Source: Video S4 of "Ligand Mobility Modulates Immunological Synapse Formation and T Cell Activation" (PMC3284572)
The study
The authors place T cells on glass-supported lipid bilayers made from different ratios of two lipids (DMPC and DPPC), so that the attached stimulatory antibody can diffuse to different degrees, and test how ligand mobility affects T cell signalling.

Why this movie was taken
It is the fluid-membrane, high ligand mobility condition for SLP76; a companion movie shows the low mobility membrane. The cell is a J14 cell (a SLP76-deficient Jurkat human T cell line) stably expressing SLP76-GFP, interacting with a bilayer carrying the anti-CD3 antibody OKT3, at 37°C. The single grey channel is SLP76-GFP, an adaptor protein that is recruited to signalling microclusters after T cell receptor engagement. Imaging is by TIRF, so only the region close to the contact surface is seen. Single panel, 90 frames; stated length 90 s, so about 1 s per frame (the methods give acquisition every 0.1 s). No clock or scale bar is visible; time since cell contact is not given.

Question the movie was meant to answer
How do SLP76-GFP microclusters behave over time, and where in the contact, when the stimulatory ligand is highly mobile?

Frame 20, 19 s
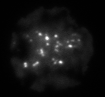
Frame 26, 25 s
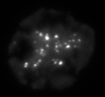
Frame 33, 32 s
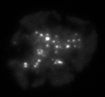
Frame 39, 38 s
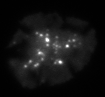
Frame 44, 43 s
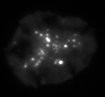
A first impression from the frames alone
Splitting repeatedly leaves a remnant at the original or trailing site, as if clusters have an anchored seed and a mobile part. The frames show the same pattern in separate places: an inner part departs toward the centre while a spot stays behind (right-flank trail by 25 s, upper-central by 30 s, outer lower-left pair at 35–36 s, upper-left at 78–82 s). The notes report each case, but their similarity is the observation here. If splitting were random tearing, both parts should often move. Inference: SLP76 complexes may include a fraction bound to immobile receptor or a membrane defect and a fraction coupled to actin flow, even on a fluid membrane.

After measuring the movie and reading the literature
Outer spots often stay when signalling clusters separate
In one T cell, when bright SLP76 spots separated the outer one moved less in 8 of 11 split-like events, but so did 12 of 13 pairs of ordinary neighbours, so the pattern does not show that clusters contain an anchored part.

The test that the anchored-seed idea most needs, receptor or ligand imaged together with SLP76, cannot be made on this one-channel movie. The test that could be made, splits against ordinary neighbours, did not favour it.

SLP76 clusters in a stimulated T cell are carried toward the centre of the contact. The first reader saw that when a cluster divides, the outer piece stays and the inner one leaves.

The four examples are unlike one another. The lower-left pair was two resolved, equal spots in frame 1 that drew together and parted with little change in brightness. The upper-left case is two spots that fused and parted. Both meet the reader's own refuting condition. The right-flank cluster travels about 2.4 um and leaves at least one faint fixed spot visible behind it, possibly there before. Only the upper-central case is convincing: a blob near the resolution limit divides, total brightness is roughly kept, and about a quarter remains at the first-frame position. It then brightens 1.61-fold, the most of the 11 stationary spots measured, but another reached 1.52-fold, so regrowth is weak evidence.

Scored across the movie, the outer part moved less in 8 of 11 split-like events; in 3 it moved more. Neighbours that had been resolved from the start gave 12 of 13. My earlier 6 of 6 had missed an event and is withdrawn. Changing the linking settings gave 6/8 to 10/13 for splits and 12/14 to 14/16 or 15/18 for neighbours. The likely reason is geometric: 64% of bright-spot windows are stationary and large outward steps are 3%, so pairs separate mainly when the inner spot leaves. Small numbers cannot prove splits and neighbours equal, and the low-mobility SLP76 cell (5/5 against 3/5) leans the other way.

That low-mobility cell also moves more than this one, which argues against trapped ligand, with one cell each. Fig 3A labels what looks like this cell D=0.72, a membrane with gel domains below 300 nm, so local obstacles remain possible. Vesicles moving between fixed clusters are also possible.

The source paper plots short and long tracks, and does not mention splitting in the parts I read. Yi and colleagues already report signalling clusters held beside immobile receptor domains, with a portion pulled off. What is left as new is one convincing event in one cell in which some SLP76 itself stays behind on a mobile-ligand membrane; its cause is untested.

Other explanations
(a) Anchored seed plus mobile part: for, upper-central (1 event) with position kept, and site (41,73) shedding twice. Against, 3/11 split-like events with the outer part moving more, neighbours alike, regrowth barely beyond other stationary spots (1.61 against up to 1.52). Untested: receptor content. About 20% as a general rule.
(b) Gel domains or bilayer defects: for, Fig 3A labels what looks like this cell D=0.72, R=1.00, the 70% DMPC membrane with domains under 300 nm. Against, full FRAP recovery there, and the low-mobility SLP76 cell moves more (median 10-frame displacement 2.16 against 0.68 px; one cell each). About 15%.
(c) Vesicular SLP76 moving between fixed clusters: for, published vesicle movement, the source paper's own suggestion, the right-flank mover slowing near a pre-existing spot. Against, no vesicle marker. About 20%.
(d) Pre-existing overlapped neighbours: seen in 2 of 4 cited cases, not excluded in the other 2.
(e) Drift, splicing: excluded as main cause. Shares overlap.

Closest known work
Nearest: PMC6336795 (Yi 2019, opened in passages). TIRF-SIM of Jurkat cells: the SLP76/LAT signalling domain lies beside the ZAP70/receptor domain; most signalling clusters stay immobile and a portion succumb to inward actin pull and detach. Same: a held site and a part pulled inward. Different: coverslip-bound antibody, receptor imaged; there the receptor domain is what stays. Left as new: only that some SLP76 may itself stay behind on a mobile-ligand bilayer, in 1 convincing event.
PMC5964120 (opened in passages): vesicles move between and dwell at microclusters; vesicle fusion and fission. Different: VAMP7, not SLP76 pieces.
PMC6624021 (opened in passages): LAT condensates coupled to actin by composition; splitting only as a tracking option in what I read.
PMC7870797 (review, opened in passages): two-domain model.
PMC5778112 and PMC12936205: search listing only; integrins slow flow, outward-moving clusters.

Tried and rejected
A check's split count (6/6 main) was rejected after I saw that it had left out the upper-central event; a check redid it at four settings and brought in counterexamples. The Fisher tests in a check rest on the old counts and are withdrawn. Movie labels S3/S4 swapped: rejected, Fig 3A agrees with the labels. Loose first scoring mixed nearby births with splits. A site printout in a check had the wrong sign and was redone in a check. Unequal apertures in a check suggested flux loss; replaced by Gaussian fits. Regrowth as evidence of a seed: weakened by the control in a check.

